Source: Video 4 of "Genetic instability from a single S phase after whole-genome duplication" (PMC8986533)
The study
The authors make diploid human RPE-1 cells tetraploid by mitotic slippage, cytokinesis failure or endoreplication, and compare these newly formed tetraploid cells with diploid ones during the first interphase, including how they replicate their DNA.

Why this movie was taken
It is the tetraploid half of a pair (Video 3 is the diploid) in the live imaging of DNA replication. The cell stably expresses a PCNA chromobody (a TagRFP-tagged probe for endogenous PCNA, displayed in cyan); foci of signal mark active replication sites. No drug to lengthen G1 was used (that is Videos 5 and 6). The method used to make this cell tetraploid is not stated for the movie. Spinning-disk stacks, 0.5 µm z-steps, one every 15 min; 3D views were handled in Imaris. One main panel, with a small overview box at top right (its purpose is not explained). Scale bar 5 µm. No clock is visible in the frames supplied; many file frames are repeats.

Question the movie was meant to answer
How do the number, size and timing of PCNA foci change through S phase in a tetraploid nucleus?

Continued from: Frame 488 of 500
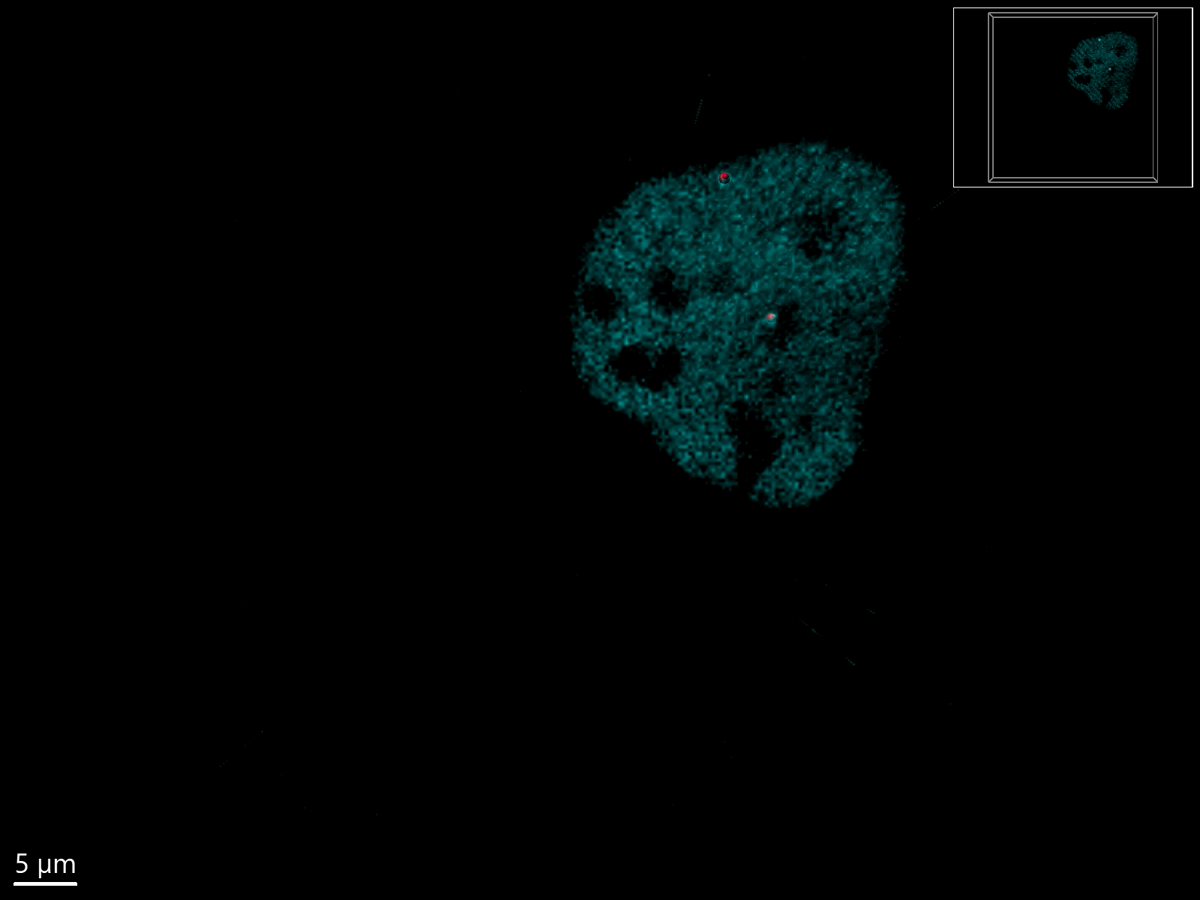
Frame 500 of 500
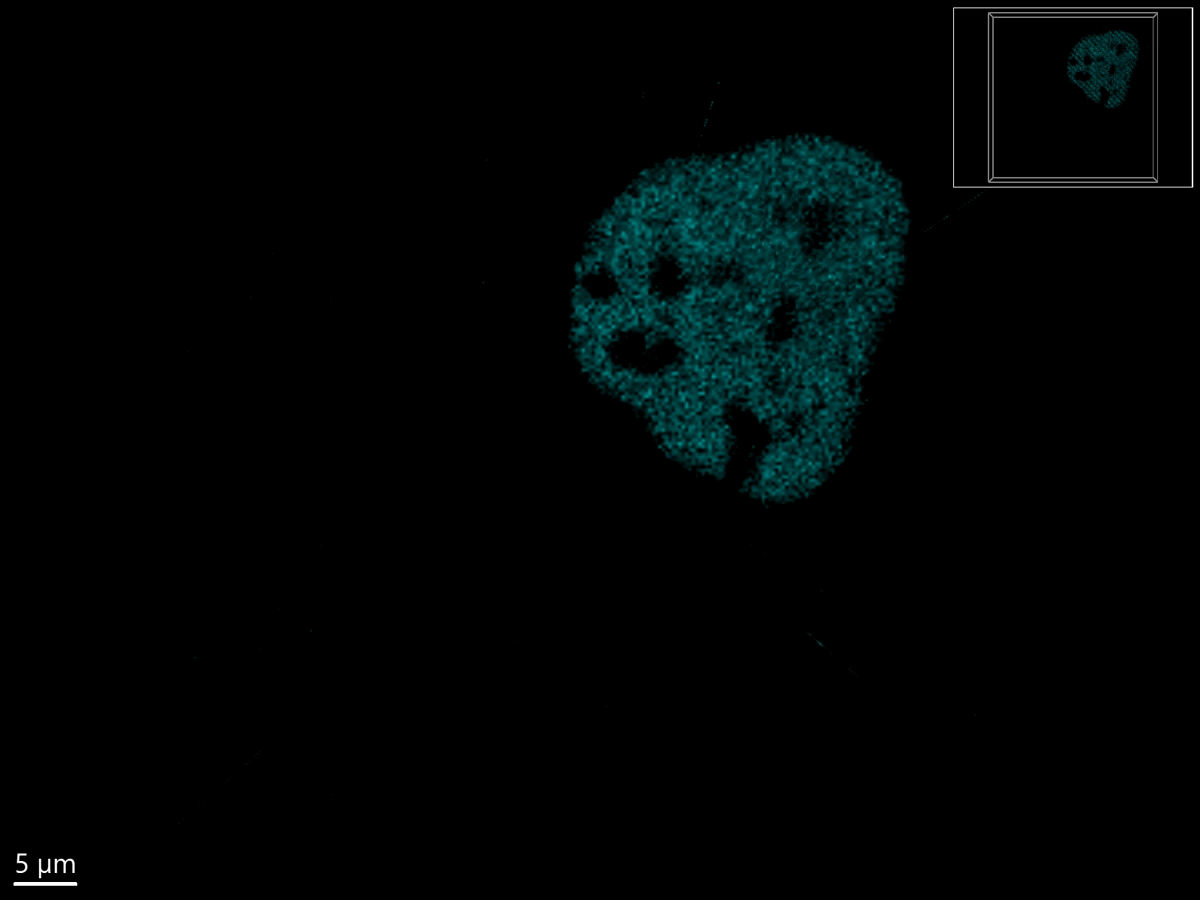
The nucleus has shut down its last visible replication sites and has probably entered G2. Both small PCNA foci, the one beside a nucleolus and the one at the nuclear edge, vanished by the next time point, and none returned at the one after. The remaining forks there have probably met and released their clamps. The two sites had lasted about an hour and a half and about an hour, so neither was a momentary event nor a lasting stall; late replication and repair over that time would still look alike. Forks carrying few clamps could also be lost in the diffuse signal.

Unloaded PCNA still fills the nucleoplasm and stays out of the nucleoli. This pool was invisible before S phase, when there was also almost no loaded PCNA, so PCNA and probe levels have probably risen during S phase. Its level held steady as the last foci faded, which argues against the display being rescaled. The intact outline shows that mitosis has not begun.

Overall, this tetraploid nucleus progressed from many small foci to fewer, larger ones, then to none. The programme therefore ran in recognisable order, but whether its foci scaled with the doubled DNA, or whether its copying was complete and undamaged, needs the diploid comparison and damage markers.

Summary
Replication forks hold PCNA while they copy DNA and release it as they finish, so its foci report where this tetraploid nucleus was replicating. The file holds 78 distinct images at regular spacing; at one stack per 15 minutes, it spans about 19 hours. The nucleus began without organised foci (frame 1), probably in G1, and the first appeared about half an hour later. By frame 66 (2.5 h) many small foci filled it. These stayed fine and dispersed through frame 196 (7.5 h), as expected of early S, with patches forming at the end. From frames 261 to 351 (10 to 13.5 h), PCNA gathered along the nuclear edge and into regional patches, probably as later-replicating chromatin fired. The fine mesh then resolved into separate foci (frame 390, 15 h), and small domains finished faster than new ones began (frames 416 to 429). About sixty foci remained at frame 442, twenty at 455 and two at 488 (18.75 h); the last vanished by the next stack. By frame 500, unloaded PCNA filled the nucleoplasm outside presumed nucleoli, probably in G2. Visible S phase therefore lasted a little over 18 hours; HeLa cells with a PCNA chromobody averaged 7.2 hours (PMC3447815), in a different line.

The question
The movie largely answers this for one nucleus. Foci began numerous and small (frames 66 to 196) and enlarged while many small ones persisted (frames 306 to 351). Discrete sites flagged by the software's spheres rose from about 18 at frame 261 to about 90 at 306 and 150 at 351. They peaked near 230 around frames 377 to 397, some three and a half to four hours before the last focus vanished. Foci then became fewer and larger (to about 150 at frame 429), number fell steeply, and the large sites shrank gradually before disappearing (frames 442 to 500). Early numbers remain uncertain, because crowded foci merge and the spheres miss nearly all of the dense early mesh. Intensities are limited too: signal stepped up across the nucleus in one stack near frame 280, and the strongest late foci saturate.

The paired diploid (Video 3) runs in the same order and also ends with diffuse PCNA, so that sequence is not special to tetraploidy. Its flagged sites peaked near 165. The tetraploid's peak is higher but less than double, yet spheres overlap, their settings may differ and each movie is one cell. The diploid was already replicating at its first stack and still had a few foci at its last, 14.25 hours later, so its full S phase cannot be compared.

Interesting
The tip site in the tapered half stayed active for almost three hours (around frames 403 to 480), strongly for about two. It could be a large heterochromatic domain or one with slow forks. An inactive X is possible but a looser fit: in mouse myoblasts its synchronous PCNA pattern lasts about 80 minutes (PMC11514477). I am confident it persisted, but not of its identity. Imaging macroH2A with PCNA, or XIST RNA FISH after fixation, plus DNA-fibre measurements of fork speed, would test this.

Late domains flared and finished out of step (frames 326 to 429), and one small edge focus first appeared only after frame 455, when about twenty sites remained. Four copies of each chromosome competing for limited firing factors could cause this, but so could normal asynchrony or, for the last focus, repair. The staggering is fairly clear, its cause a guess. Tagging all copies of one late locus in diploid and tetraploid cells, then raising firing factors, would test it.

The nuclear footprint widened early, then stayed near 26 by 28 µm from about frame 280 while replication continued for eight hours. Nuclear growth may be uncoupled from DNA content, or growth may have occurred in height. Confidence is low, because foci outlined the early nucleus poorly. A nuclear-envelope marker with volume measurement would decide.

